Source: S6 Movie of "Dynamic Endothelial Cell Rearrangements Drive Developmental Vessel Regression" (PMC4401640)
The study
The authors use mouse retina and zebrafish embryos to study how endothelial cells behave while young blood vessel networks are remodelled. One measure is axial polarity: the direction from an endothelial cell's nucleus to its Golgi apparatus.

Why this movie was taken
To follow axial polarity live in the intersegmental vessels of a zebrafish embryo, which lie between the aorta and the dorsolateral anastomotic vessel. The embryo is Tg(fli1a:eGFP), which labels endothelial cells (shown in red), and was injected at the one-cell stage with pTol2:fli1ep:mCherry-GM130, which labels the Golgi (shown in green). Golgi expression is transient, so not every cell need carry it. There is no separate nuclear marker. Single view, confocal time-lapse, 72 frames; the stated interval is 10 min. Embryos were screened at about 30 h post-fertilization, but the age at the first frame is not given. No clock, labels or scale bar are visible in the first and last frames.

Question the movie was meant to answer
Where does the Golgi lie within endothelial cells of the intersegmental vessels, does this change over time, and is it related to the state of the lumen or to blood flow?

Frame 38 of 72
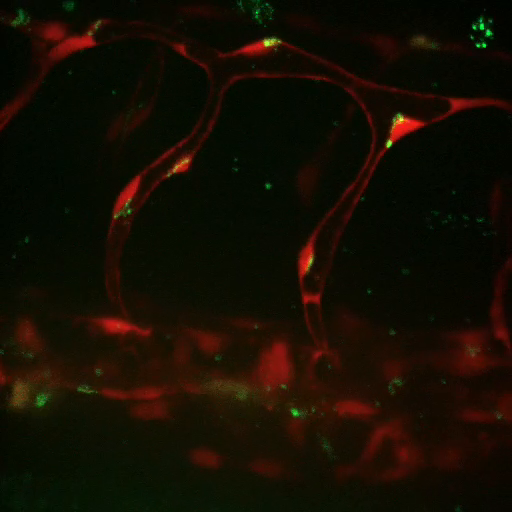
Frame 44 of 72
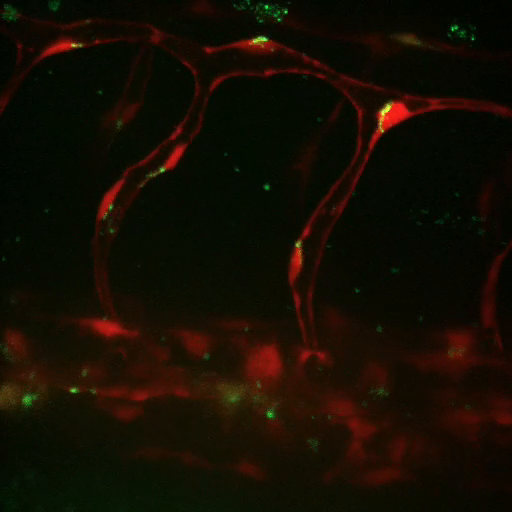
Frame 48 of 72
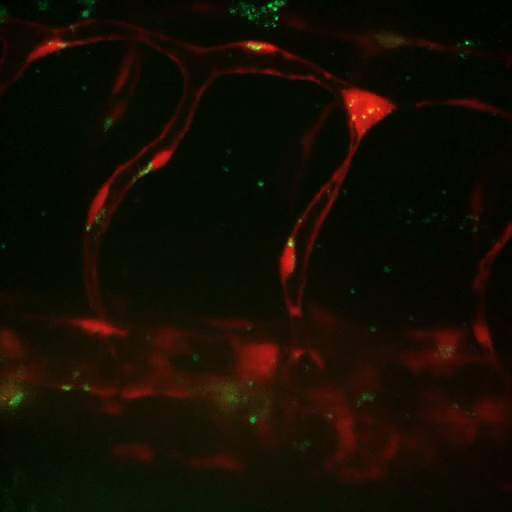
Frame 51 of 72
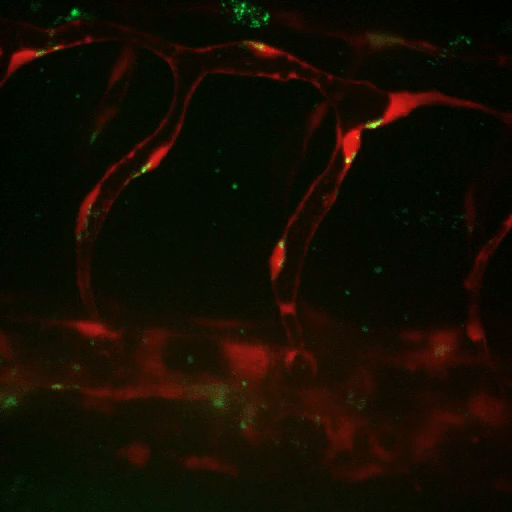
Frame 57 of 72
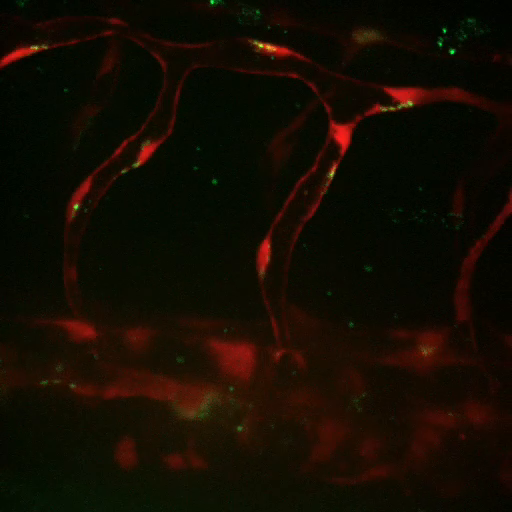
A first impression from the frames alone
After division the right tube widens while its aortic side still looks blocked, so filling may come from the dorsal vessel. Seen: the tube is narrow and pinched at frames 48-49. By frames 51-53 its shaft is clearly wider and the junction has a large cavity, yet an eGFP-rich septum still crosses the tube below the lower cell. A narrow passage remains at the mouth. Inference: if the septum is complete, pressure or fluid came dorsally, perhaps from the open middle vessel through the anastomotic vessel, or the cells inflated the cavity themselves. The ventral daughter already holds a ventral GM130 cluster at this stage, so direct flow from the aorta through this root is a poor explanation for how that axis first formed.

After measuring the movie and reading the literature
Vessel re-inflates while its aortic end looks plugged
In one young fish vessel, after one cell division at its top, the tube widened within 10-30 minutes while a plug still seemed to cross its aortic end; where the fluid came from was not tested.

What is untested comes first: one view every 10 min, without dye, blood cells or depth, cannot show whether the plug was complete or which way fluid moved, and nobody blocked the neighbouring vessel. The count is one division in one vessel.

The first reader's observation holds. When the cell at the dorsal junction rounds (frames 47-49), the tube below narrows and a bright bar closes its root from frame 48. Mid-shaft width falls from 19.5 px at frame 45 to about 15, then reaches 21.8 at frame 50 and 24.5 at frame 52. The bar has no dark gap in the imaged plane through frame 52, splits at 53 and is gone at 56. Some 30-45% of the gain is recovery of width lost in mitosis; the middle bin ends 28% above its earlier width. The middle vessel shows no rise at frames 50-52. But its upper shaft dips at frame 47 and rises at 56, as the right tube does, so only the frame 50-52 step is clearly local.

Filling from the dorsal side is the best reading, at about 50%. The plug lies nearer the aorta at frames 51-53 as the tube widens. Evidence against is real. The first widening step precedes that movement. An earlier plug, at frames 35-38 and without division, came with narrowing (17.5 to 13.5 px) although the dorsal junction looked open then too. So the shaft widened in 1 of 2 plug episodes, and an open top alone is not enough. A leak past the plug (about 30%) and shape recovery (about 15%) stay open.

The link to polarity is weaker than it looks. The lower cell's Golgi stays dorsal during the widening and turns ventral as the second plug clears (-13 px at frame 53, +10 at 56). After the first plug cleared it turned the other way, from +7 to about -13. One of two events cannot support a rule. The ventral Golgi of the new daughter is also uninformative, since the mother's looked ventral earlier.

Movie S5 repeats collapse and rebound at one division, without a plug; no other movie repeats the plugged case. Fig 5E, which shows this movie, and the text passages read do not report it. The nearest paper, Aydogan et al. 2015 (PMC4610218), already reports lumen collapse in mitosis, immediate re-inflation, and inflation by plasma from one or both sides. What remains new is one example with the aortic root apparently plugged.

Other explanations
1. Leak or brief opening past the plug, about 30%. For: single view, 10 min gaps, plug episodes of only 40-70 min, split plug at f53. Against: no dark gap in the plug row at f48-52.
2. Shape recovery after mitosis with little net inflow, about 15%. For: 30-45% of the gain is recovery, and depth is unseen. Against: all three bins widen and the plug moves away, so the segment also lengthens by f52.
3. Focus or drift, about 5% for f50-52 (sharp walls, no rise in the middle vessel). More likely for the f53-55 dip and the f56 rise, which the middle vessel's upper shaft shares.
4. Separate question, the plug's nature: a stuck labelled blood cell, about 10%; concave ends continuous with both walls favour endothelial cytoplasm.
Polarity: the daughter's ventral Golgi is weak evidence on flow, because the mother's Golgi looked ventral earlier (f23-35, by eye) and reassembles in division. For the lower cell, 1 of 2 plug clearings is followed by a ventral turn (f54-56); after the other (f39) the Golgi turned DORSAL. So the movie does not show that opening the root turns the Golgi.

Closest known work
Nearest, opened as passages: PMC4610218 (Aydogan, Biol Open 2015). Same: zebrafish segmental-artery and DLAV divisions; transcellular lumens inflated from one or both sides by plasma, collapsing on a local pressure drop or in mitotic rounding, re-inflating right after; DLAV lumen may connect to stalk, neighbours or both. Differs: the passages read show no separate root plug during re-inflation.
PMC4401649 (Lenard 2015, passages). Same: lumens collapse and reform rapidly under intermittent flow. Differs: subintestinal vein pruning.
PMC4895482 (Kwon 2016, passages). Same: Golgi turns against flow, in ISVs within 30 min of flow onset, and most daughters within 105 min of division. Differs: no plug.
PMC6294260 (passages). Same: ISV cells polarise against flow. Differs: concerns venous conversion.
Left as new: one example of re-inflation after division while the aortic root looks plugged.

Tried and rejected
Width script failed once. Threshold edges failed from about f52; wall peaks replaced them and failed after f66. First control on the middle vessel and DLAV lost its targets; redone for the middle vessel only, with an upper shaft that fluctuates by about 4 px. DLAV width was never measured. S4 rejected as a blind-end example. Rejected from my first draft: 'over half of the widening is recovery' (the numbers give 30-45%), 'the middle vessel is steady' (only its lower shaft is), and the reading that the Golgi flip tracks plug clearing (1 of 2). Eight searches gave no title or opening on a root plug with dorsal refilling; openly licensed papers only.

